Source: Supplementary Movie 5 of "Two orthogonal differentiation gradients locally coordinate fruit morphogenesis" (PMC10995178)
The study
The authors follow growing floral organs by confocal live imaging, usually every 24 h, segment and track the surface cells in MorphoGraphX, and test how growth and differentiation patterns relate to tissue identity in the gynoecium (female organ).

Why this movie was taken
It compares a normal sepal with one given partial carpel identity. Left: wild-type sepal. Right: sepal of an ap2 mutant, known to form carpel-like structures, including placenta and ovules, along its margins (printed label ap2-2; the paper and supplement say ap2-7). Colours are a computed heat map, not a fluorescent reporter: area expansion of each cell, the percentage increase in its area (daughters included) between consecutive time points, from 0 (blue) to 100% (dark red). Each panel has its own clock, from 0.0 h to 144.0 h (left) and 192.0 h (right). Frames between imaging times are probably interpolated (not stated). Scale bars 100 µm.

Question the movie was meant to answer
How is cell growth distributed across the sepal over time, and does it differ between wild type and mutant?

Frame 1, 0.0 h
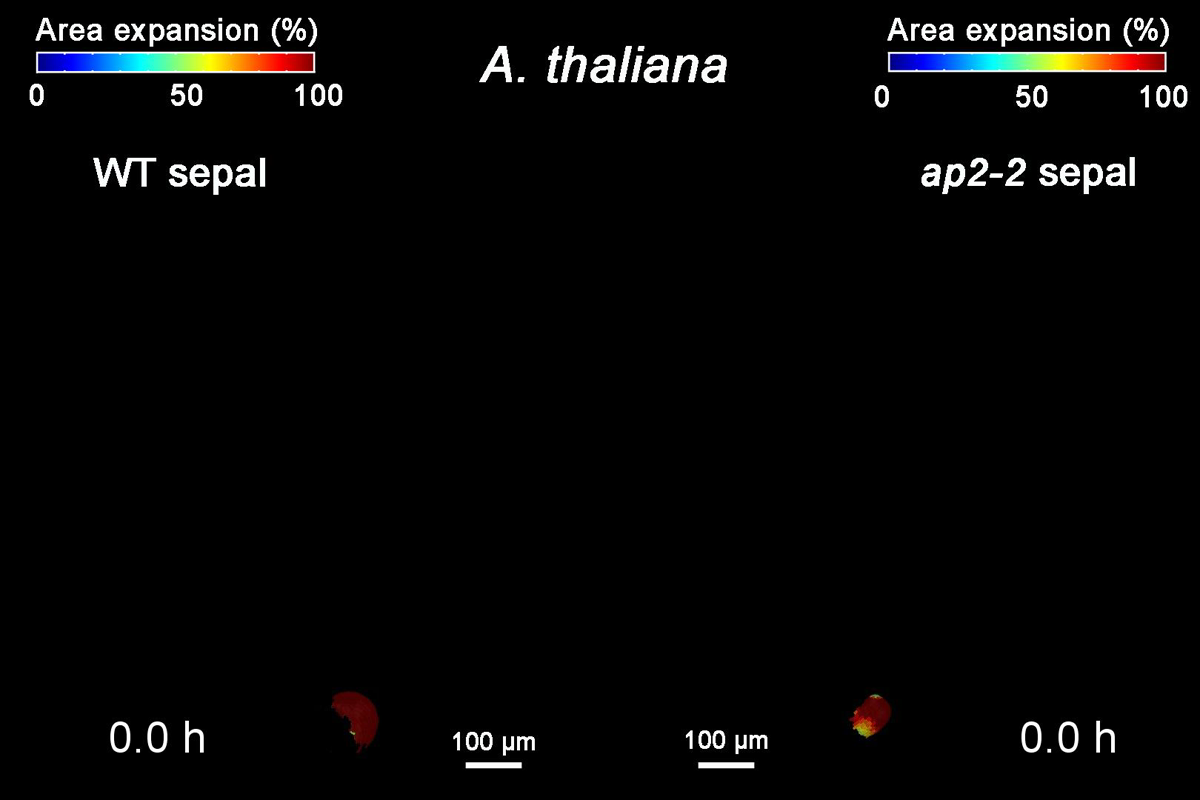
The sepal is the flower's outermost organ, and its surface cells drive its spread by expanding under turgor as their walls yield, while division partitions the new area. In wild-type Arabidopsis, earlier live imaging showed very young sepals growing fast throughout and fastest near the tip, then slowing and differentiating from the tip downward, so that growth persists longest near the base (PMC9931181). AP2 helps specify sepal identity and keeps the carpel-identity gene AGAMOUS out of the outer whorls; without enough AP2 activity, sepals take on carpel features, including placenta and ovules along their margins. The experiment asks whether this change of identity also changes where and for how long cells grow.

Both organs are still small primordia, about 80–110 µm long. Nearly all tracked wild-type cells are at the top of the scale, so they at least double their area over the interval, and differences above 100% are hidden. Most of the mutant primordium is also growing fast, but cells at its lower end, probably the base, and a small group at the opposite end expand less, around 50–75%. This could be an early effect of mixed identity, but a difference in stage or less reliable segmentation at the primordium's edge could explain it too. Matching clocks need not mean matching developmental stages.

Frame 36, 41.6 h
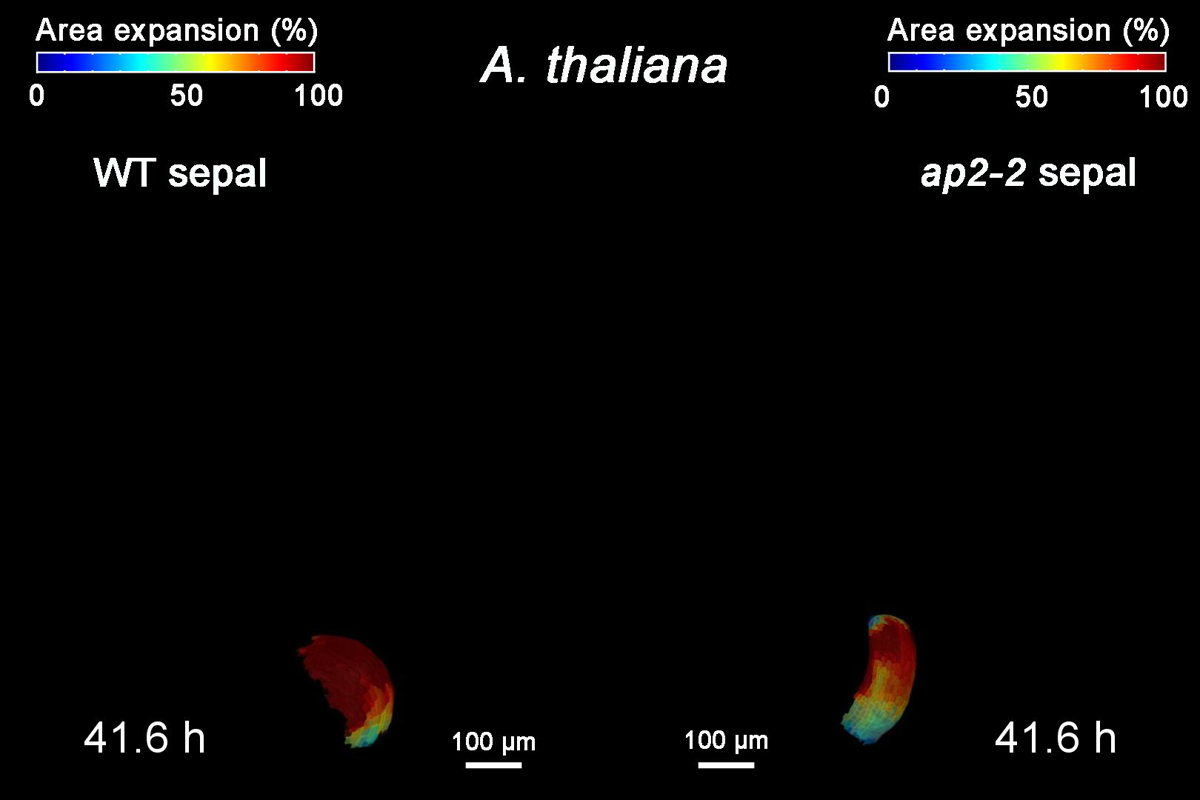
Both sepals are still enlarging quickly, but growth is now graded along their length. The wild-type organ has roughly doubled in length to about 220 µm; the mutant has nearly tripled to about 230 µm and is narrower. In the wild type, most cells still at least double their area, while those near the presumed base have dropped to about 35–65%. In the mutant the slowdown spreads further: basal cells reach about 30–45%, mid-organ cells about 60–75%, and the fastest growth remains in the upper part and along the flanks. Basal cells probably yield more slowly to turgor at this stage. Fast growth toward the tip above a slower base is how very young sepals grow in other imaging, so neither organ has yet entered tip-first maturation.

The small slow group at the mutant tip has also slowed further, to about 30%, perhaps as those cells begin to differentiate. Because the wild type now shows a slow base too, the mutant's earlier one need not reflect carpel identity; it may simply be ahead in stage.

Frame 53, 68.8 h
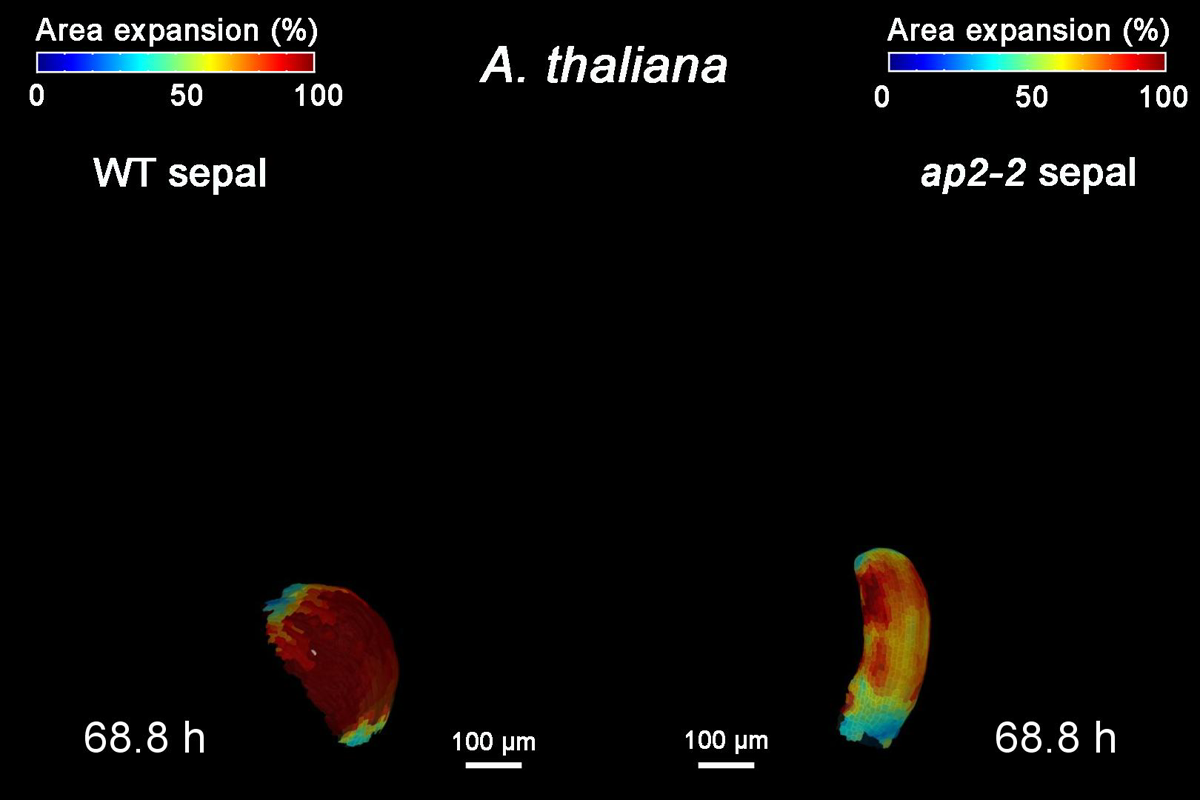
The wild-type sepal has begun to slow at its tip, where cells that were doubling in area now expand by only about 30–50%, while most of the blade still at least doubles. Near the base, flank cells that were lagging have sped up, leaving only a small slow zone. Fast growth is therefore moving toward the base, as in other studies, where tip cells drop to 0–50% per day at stage 8 (PMC9931181); there, reactive oxygen species appear first at the tip and spread downward (PMC12132203) and signal maturation, probably through stiffer walls. Because colours blend between imaging times, the onset cannot be dated closely.

The mutant has lengthened to about 360 µm but remains narrow. Its upper half has slowed, mostly to 70–85%, while mid-organ cells have caught up slightly, flattening the gradient above a persistently slow base. The fastest cells now lie mainly along one side, possibly a margin. This alone does not point to carpel identity, because normal sepals just before their tip slows also grow fastest along the margins (PMC9931181), and no ovules are visible. The mutant's early tip slowdown still fits a more advanced stage.

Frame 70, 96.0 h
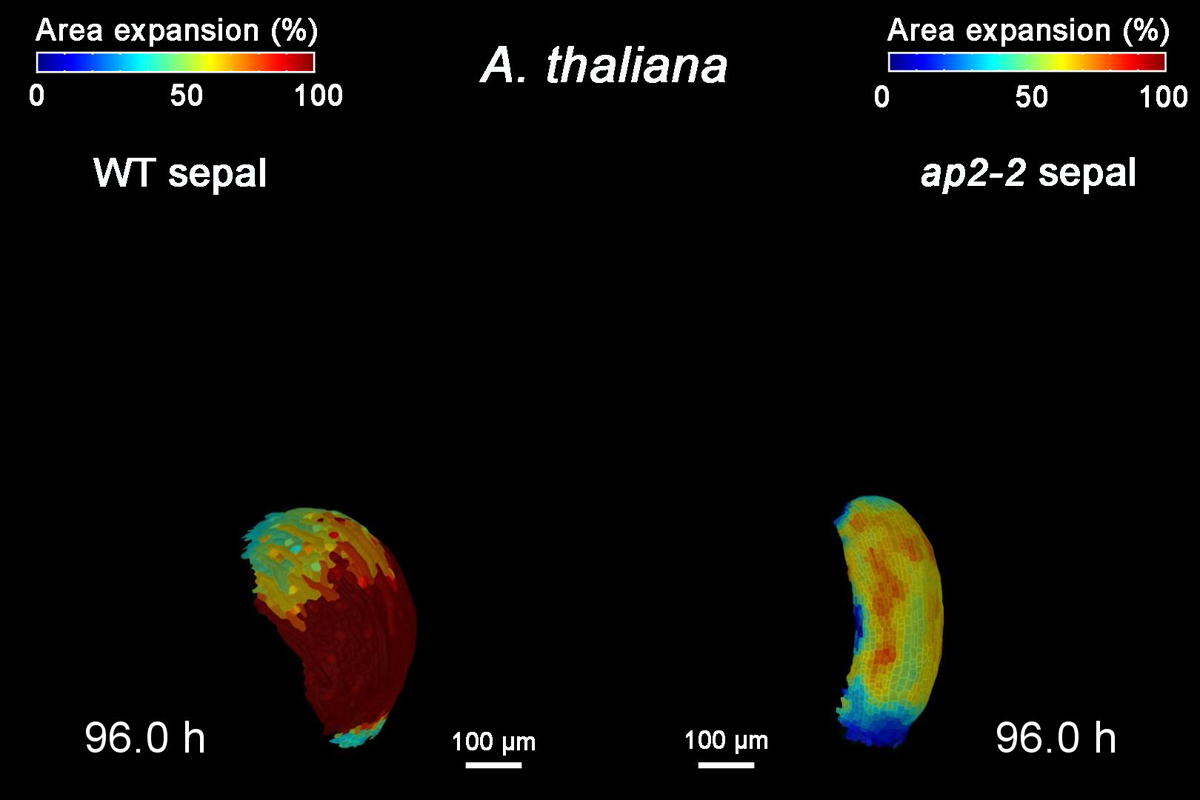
The wild-type sepal is maturing from the tip toward the base: cells across roughly the upper third have slowed to about 40–75%, while nearly all below still at least double, carrying the organ to about 440 µm. Only a thin rim at the very base still grows by about 40%. The front is jagged, following elongated cells, so neighbours slow at different times. Within the slowed zone, small rounded cells grow slower or faster than those around them; these are probably stomatal-lineage cells, which in other sepal studies differentiate from the tip downward (PMC2867943).

The mutant reaches about 450 µm without such a front. Most of its blade expands by a fairly even 55–75%, with faster patches along the middle, and the lowest cells have almost stopped, at roughly 10–20%. A more advanced stage alone now explains this poorly, because the growth pattern itself differs, perhaps reflecting carpel identity. The fast strip along one side has faded, and a patch of cells midway along that edge is now very slow, although edge segmentation is less reliable.

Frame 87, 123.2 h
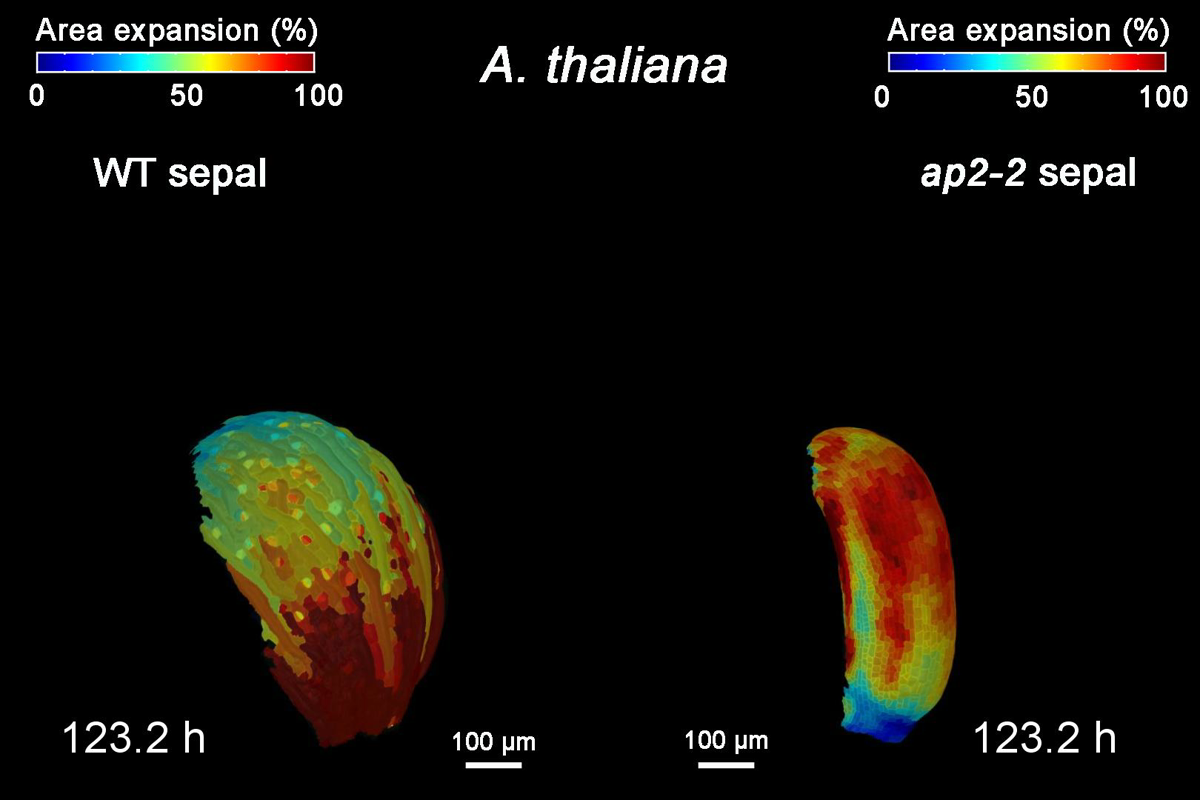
The wild-type slowdown has swept further toward the base, leaving doubling mainly in the lower third. The slow basal rim has gone, so the lowest tracked cells now also double, unless that rim dropped out of the tracked surface. Tip cells expand by about 25–45%, yet growth below has lengthened the sepal to about 620 µm and broadened it. Long cells, probably giant cells, extend the slowdown into faster tissue, so cell type as well as position probably affects when growth slows. Among them, many small, probably stomatal-lineage cells grow faster than their neighbours; in other work, such cells go on dividing after the pavement cells around them.

The mutant reaches only about 570 µm and stays narrow, but much of its upper half and a central strip have accelerated to about 70–90%. Its earlier tip slowdown was therefore temporary, not the onset of maturation I suggested. A slow strip of about 40–60% now separates this central strip from a fast edge. Such sideways patterning could reflect carpel-margin identity, though edge segmentation remains uncertain and no ovules are visible. The lowest cells still grow by only about 15–25%.

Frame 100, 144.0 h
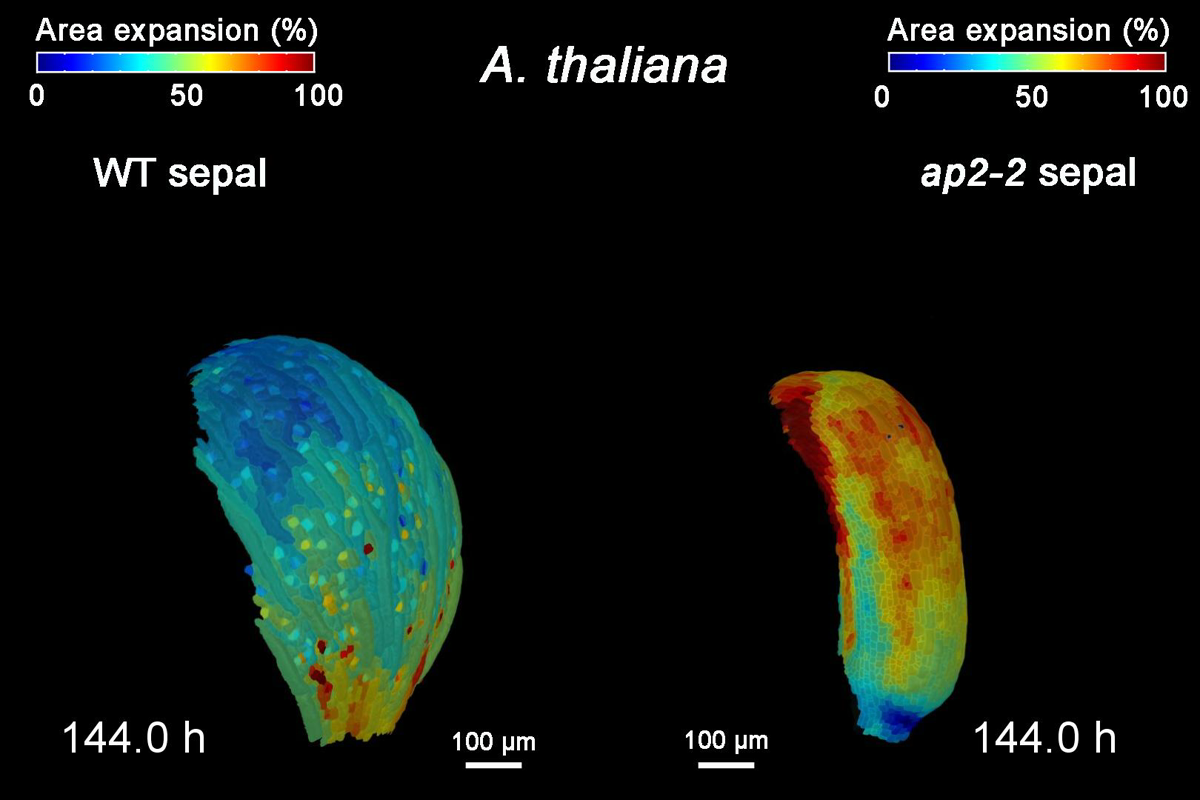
The wild-type sepal is now slowing along its whole length, and no broad zone of doubling is left. Cells in the upper third expand by only about 25–35%, mid-blade cells by 35–50% and basal cells by 50–75%, so the tip-to-base gradient persists at a lower level. The sepal still reaches about 760 µm, with its giant-like cells stretched further. Among them, many small cells grow at 50–70%, a few still double and a few have almost stopped, as expected if stomatal lineages are at different stages, some perhaps already guard cells.

The mutant, about 680 µm long, keeps growing, but unevenly from side to side. Its upper blade and a central strip expand by about 65–80%, while the lower flanks grow by 45–60% and the slow strip beside the margin by 40–50%. At the base, arrest is now confined to a small patch of about 10–20%, and the cells around it grow by 30–40%. The upper edge at least doubles across a band several cells wide, making the fast edge less likely to be a segmentation error. This could be carpel-like margin growth, though no ovules are visible. Its cells remain small and blocky, without obvious giant cells, so division probably keeps pace with expansion and maturation is delayed or different.

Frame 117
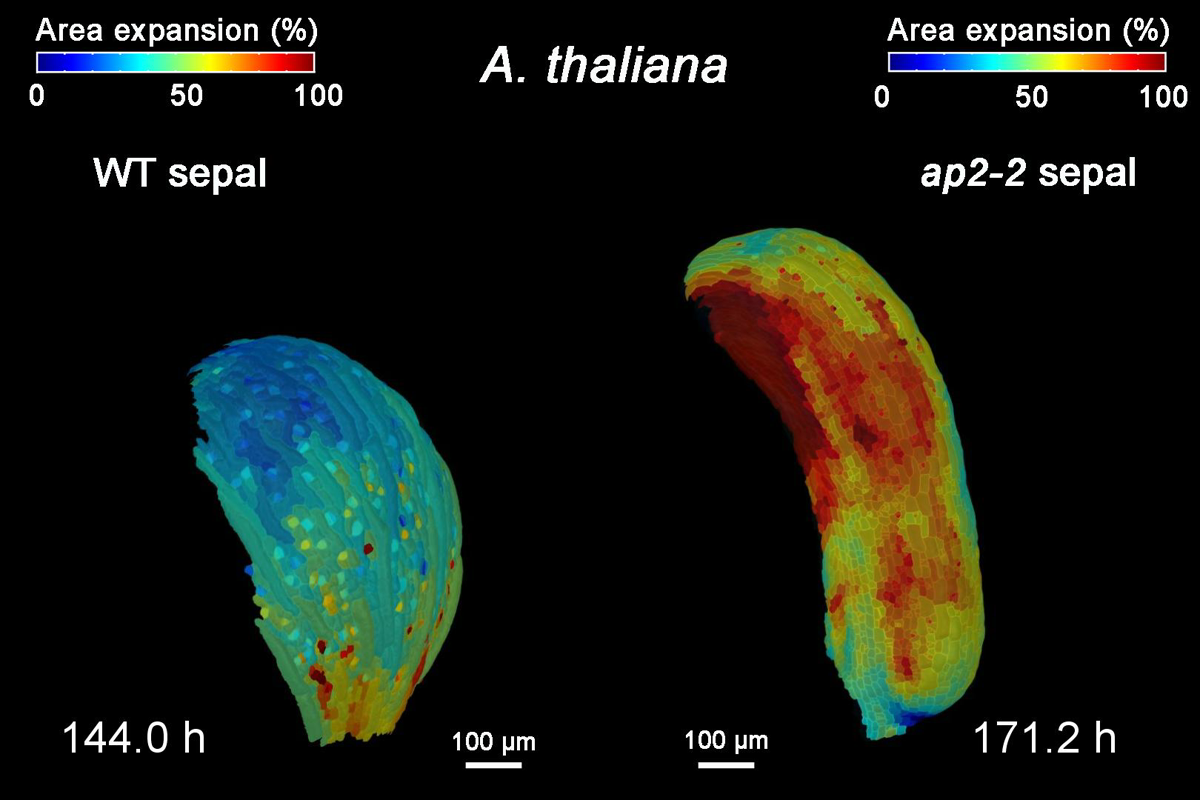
The mutant sepal is still in strong growth, now about 940 µm long, while its tip slows. Tip cells have dropped to about 45–65%, from near 70% at 144 h, but the upper blade below them expands by about 70–90% and the lower blade has sped up to about 60–75%. Small fast cells sit among the slower, now longer cells near the tip, much like the probable stomatal lineages in the wild type. This may be a delayed version of the sepal's tip-first programme, but the earlier tip slowdown reversed, so it may not last.

The sideways pattern has strengthened in the upper half: the fast margin is a much broader band that at least doubles, and the opposite flank grows by only about 40–55%. Some of that breadth may come from the organ turning to show more of its edge. The base has recovered to about 40%, with only a small patch still near arrest, so its earlier stop was not permanent for most of these cells. Carpel-like margin identity remains plausible, but no ovules are visible. Many upper cells have lengthened and are no longer small and blocky. The wild type stays at its final time point, so it gives no comparison here.

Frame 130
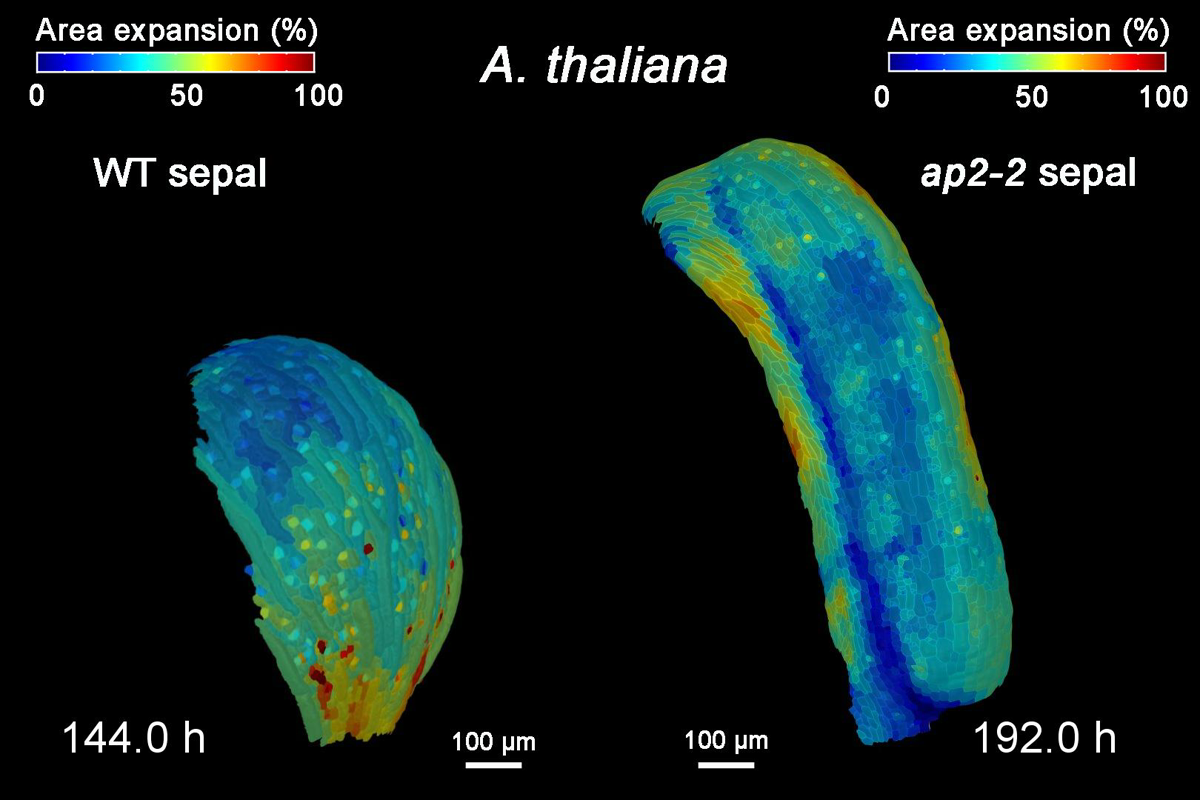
The mutant sepal has now slowed across its blade, but its growth is patterned from margin to centre more than from tip to base. Most blade cells expand by about 25–40%, against 60–90% before, yet the organ still reaches roughly 1,100 µm. The tip grows at about 40%, slightly faster than much of the blade below it, which weakens my suggestion of a delayed tip-first programme.

A narrow file of small cells, only about 20 µm wide higher up, has almost stopped beside the fast margin, at about 10–25%, and broadens into the base, which has slowed again to about 25%. In its upper part these cells had been close to doubling. Beyond it, elongated margin cells have slowed to about 50–70%, and the upper part of the opposite flank has sped up to a similar rate. The wild-type gynoecium imaged in the same study ends in a similar state at 264 h: narrow files at about 15–20% separate valves growing by 27–40% from the replum between them, and small cells across the valves outgrow their neighbours. The slow file could therefore be a valve-margin-like boundary between carpel-like margin and blade, although the mutant margin grows faster than the blade, unlike that replum, and no identity marker or ovules are visible. Scattered small, rounded cells in the mutant blade also outgrow their neighbours, probably as stomatal lineages.

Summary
Sepal surface cells expand under turgor as their walls yield, and division partitions the new area. Both sepals begin with fast growth above a slower base. In the wild type, nearly all cells at least double at 0 h. Slowing starts at the tip by 68.8 h and moves toward the base through 123.2 h; a thin slow basal rim, still present at 96 h, has gone by then. By 144 h most of the organ has slowed, and it is about 760 µm long. Giant-like cells stretch among small, probably stomatal-lineage cells with varied growth. This fits the tip-first maturation known from other sepal studies, in which the base grows longest (PMC9931181).

The mutant stays narrow. Its upper half slows by 68.8 h, then speeds up again by 123.2 h. Its lowest cells fall to 10–20% at 96 h, but most of the base recovers to about 40% by 171.2 h before slowing again. A fast margin is clear at 144 h and broader at 171.2 h. By 192 h most of the blade has slowed to 25–40%, the margin less so, and an almost arrested file of cells separates them. The organ is then about 1,100 µm long.

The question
Growth is distributed differently in these two sepals. Wild-type growth is ordered mainly from tip to base, with a front passing toward the base (68.8 to 144 h). The mutant has no lasting front of this kind: its base slows early, its growth lasts longer, and its late differences run from margin to centre (123.2, 144 and 192 h). At 192 h its blade and slow file resemble the valves and valve margins of the wild-type gynoecium in the same study.

The movie answers the question clearly for this pair but only partly for the genotypes. There is one sepal of each, stages may not match, rates above 100% are hidden, and wild-type data end at 144 h. It shows no identity marker or ovules, so it cannot show that carpel identity causes the difference.

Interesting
1. A narrow file of small mutant cells nearly stops beside a faster margin (192 h), foreshadowed lower down by a slow strip at 123.2–144 h. The wild-type gynoecium shows similar slow files between valve and replum at 264 h, so a valve-margin-like boundary is plausible. The growth contrast is clear; the identity is still inferred. Test: image SHP2 or IND reporters while tracking growth, and remove SHP1/2 or IND in ap2.

2. The mutant base falls to 10–20% while the blade grows (96–123.2 h), then mostly recovers, whereas the wild-type base ends as the fastest region. Basal cells may pause, or acquire another identity, perhaps stalk-like. I am fairly sure of the early slowdown, less of its cause, since the basal tissue in view may change between imaging times. Test: track more sepals with division and differentiation reporters.

3. Giant-like cells are prominent in the wild type but not obvious in the mutant. Altered identity may limit endoreduplication, the genome copying without division that produces giant cells. Confidence is moderate for the cell pattern and low for the cause. Test: measure ploidy and ATML1 and LGO activity, and overexpress LGO in ap2.

